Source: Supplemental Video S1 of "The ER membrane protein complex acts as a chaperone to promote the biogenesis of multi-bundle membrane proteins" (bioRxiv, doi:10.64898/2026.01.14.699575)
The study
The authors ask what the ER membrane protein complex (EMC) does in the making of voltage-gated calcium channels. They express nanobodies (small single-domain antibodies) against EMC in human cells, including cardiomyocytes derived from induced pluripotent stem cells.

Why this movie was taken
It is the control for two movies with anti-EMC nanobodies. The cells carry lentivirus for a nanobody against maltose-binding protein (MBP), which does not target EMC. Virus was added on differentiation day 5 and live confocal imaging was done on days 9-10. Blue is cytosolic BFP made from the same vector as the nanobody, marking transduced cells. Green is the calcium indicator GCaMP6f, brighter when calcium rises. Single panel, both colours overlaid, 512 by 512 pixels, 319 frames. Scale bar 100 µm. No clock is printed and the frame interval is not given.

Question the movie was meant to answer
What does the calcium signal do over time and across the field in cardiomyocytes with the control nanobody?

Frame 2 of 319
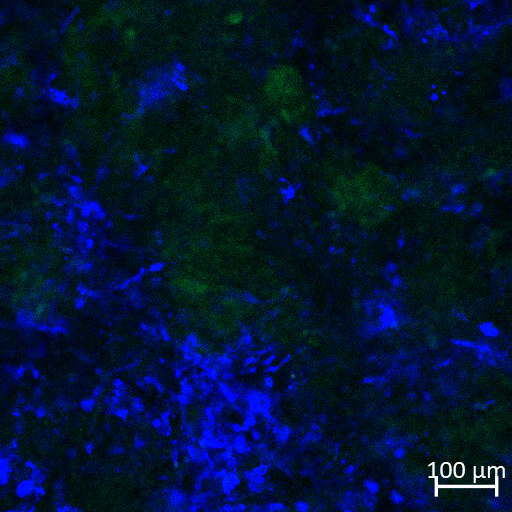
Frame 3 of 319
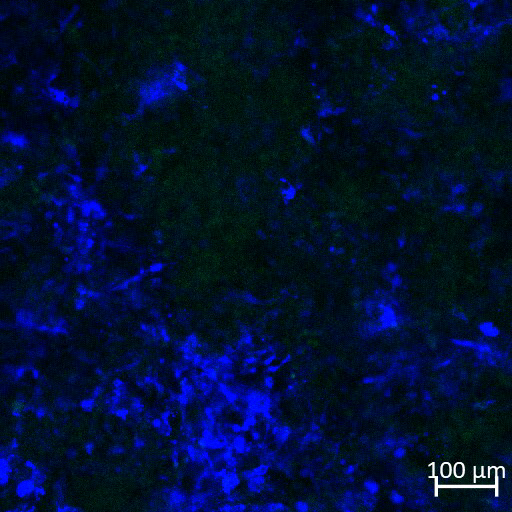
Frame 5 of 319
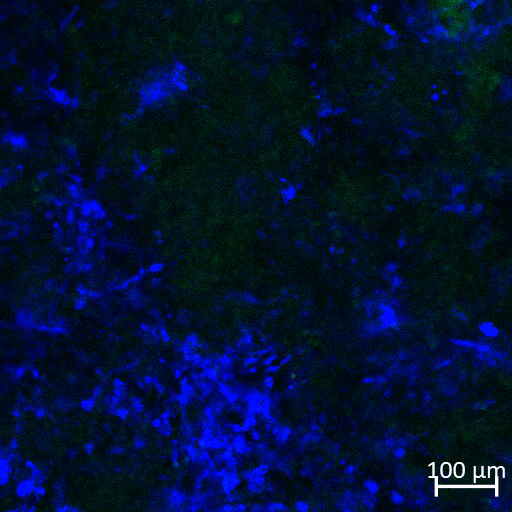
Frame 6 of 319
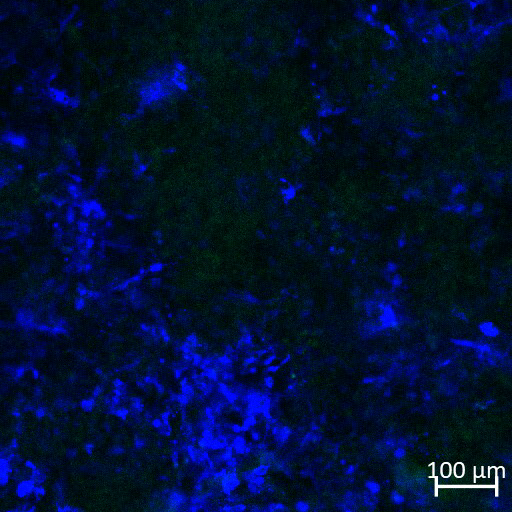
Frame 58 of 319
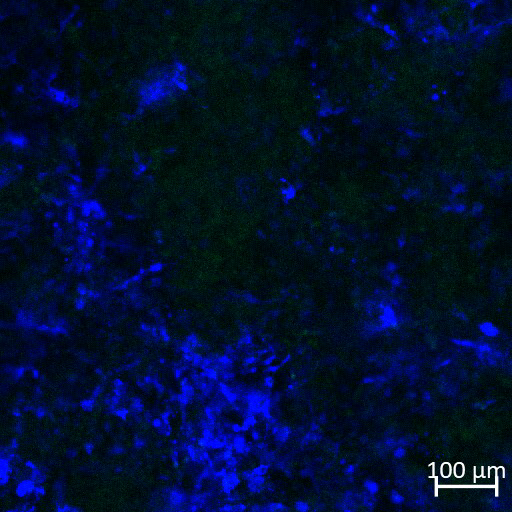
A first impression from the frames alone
The upper right margin fires late, possibly in steps: upper cells, then the right-edge strip, then the corner. Seen: the upper-edge cell shares scan rows with the corner cluster, yet is lit while the corner is dark (frames 2, 64). The round upper-central cluster is lit in frame 119 while the right-edge strip on similar rows is dark. Other frames look intermediate: strip lit with corner weak (82, 137), both lit (10, 155, 246), and corner lit with strip weak or fading (5, 110, 291). Sorted by phase these could form one repeated sequence. The scan alone cannot delay cells on the same rows. Inference: slow conduction through poorly coupled tissue into this margin, or a local pacemaker following the main rhythm with a lag. The strip-to-corner step is less secure than the corner's lag because those two lie on different rows.

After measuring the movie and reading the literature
Upper right heart-cell patch fires slightly late
In one film of young human heart cells, a patch at the upper right lights up slightly after the other cells, and in 25 frames a neighbour on the same scan rows is bright while the patch's corner is still dark, so row scanning cannot explain the delay; why it is late was not tested.

Three tests that would give the cause could not be run: fast voltage mapping, gap-junction block and a wider field. What follows is about timing, in one field.

The control culture beats as separate calcium-active islands. The first reader saw the upper right margin light late. That holds. A small cell at the top edge and the upper right corner lie on the same scan rows, yet in 25 of 319 frames the edge cell is bright while the corner is dark, and in none the reverse. Where a short time step follows, the corner lights next in 11 of 11; in the other 14 the next frame comes too late to see it fire. At looser cut-offs reverse frames do appear, up to 25, but 24 of 24 tested follow a lit sheet and are fading, so they reflect the corner's later decay.

Frames caught while the sheet was firing give a clock. Within 0.2 of a scan frame the edge cell is dark in 9 of 9 beats. At 0.41-0.56 it is lit in 10 of 10 while the corner is dark in 8 of 10. At 0.69-0.85 the corner is lit in 6 of 6. A beat lasts about four scan frames, so the corner trails the sheet by roughly 0.15 of a cycle, assuming the scan fills the frame interval. Seconds cannot be given. The lag varies somewhat between beats.

The steps are only partly upheld. Edge before corner is secure. Strip before corner is mostly what scanning lower rows later would produce: 23 frames against 18.9.

Much of the apparent climb of the wave up the picture is probably rolling scan too, but without line timing a real upward wave cannot be excluded. Same-row comparison shows a small real spread, with the right-middle patch leading the centre by 15-18 rows in 6 of 6 frames. The paper's 'synchronized, circulating' waves are thus supported for synchrony; circulation was not shown by these tests. Frames also seem unevenly spaced, so beat rates counted in this decoded file would be unsafe.

Delayed conduction into the margin is the simplest explanation, inferred. A free-running pacemaker is unlikely; an entrained one, a route outside the field, or a late indicator response remain open. The anti-EMC movies have no coordinated sheet and cannot test it.

The paper's searched text and figures S3, S6 and 4 do not report this lag. Conduction delay in human iPSC cardiomyocyte sheets is known, as is delay across fibroblast links. This is one ordinary further instance.

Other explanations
1. Scan rows make the whole lag: excluded for edge-corner (same rows, 25 vs 0); likely for most of strip-to-corner. As the whole explanation 0.03.
2. Same onset, slower decay: decay does differ and makes the reverse frames at loose cut-offs, but cannot make 25 edge-lit/corner-dark frames or the 8 of 10 dark corners at 0.41-0.56 frame. 0.03.
3. Free-running local pacemaker: would drift through all phases; order is kept in both halves over about 127 cycles. 0.02. Entrained pacemaker with a lag: not separable without perturbation. 0.15.
4. Detour through tissue outside the field: a form of the best explanation, not separable.
5. Late indicator response instead of late excitation (indicator or buffering differences): not tested. 0.07.

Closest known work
Nearest, PMC6610482 (opened in part): optical mapping of patterned atrial-like human iPSC cardiomyocyte sheets shows conduction delay and regional block beyond a narrow-to-wide junction, worsened by fibroblasts. Same: delayed local activation in human iPSC cardiomyocytes. Different: atrial-like, patterned, fast pacing, fast mapping; here an unpatterned, spontaneous day 9-10 culture and slow scanning.
PMC3123623 (opened in part): a fibroblast between two cardiomyocytes delays firing 0.7-6 ms, two about 11 ms. Different: chip and electrodes; absolute delay here unknown.
PMC10487143 (opened in part): review; isochrone maps show heterogeneous activation in hiPSC-CM monolayers, and sensors faster than 500 Hz are advised.
PMC7031392 (opened in part): circulating waves in hiPSC-CM rings, real re-entry, not shown here.
PMC8178324: listing only.
Left as new: only this one instance.

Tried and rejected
My earlier claim that the partly lit front lies at the same height across patches failed: the right-middle patch leads the centre by 16.7 +/- 0.9 rows in 6 of 6 pairs, and the left patch lags; a first version of that test with a sharp-edge detector found no frames. A scan-fill estimate of 0.93 does not separate scan from a real wave. A parametric fit with uniform frame spacing gave R2 0.75-0.83 and inconsistent delays, not used; a refit on corrected times returned nothing. Frame spacing looks uneven: beat-phase steps are bimodal (about 0.25 and 0.50 cycle) and match a regular drop pattern in 98.7% of 318 steps, against about 61% for shuffled order; this implies about 38% of frames missing from the file as decoded. Coherence improved only modestly on corrected times (corner 0.41 to 0.47), and whether export or decoding did it is unknown. Steps inside patches were too coarse for scan calibration.

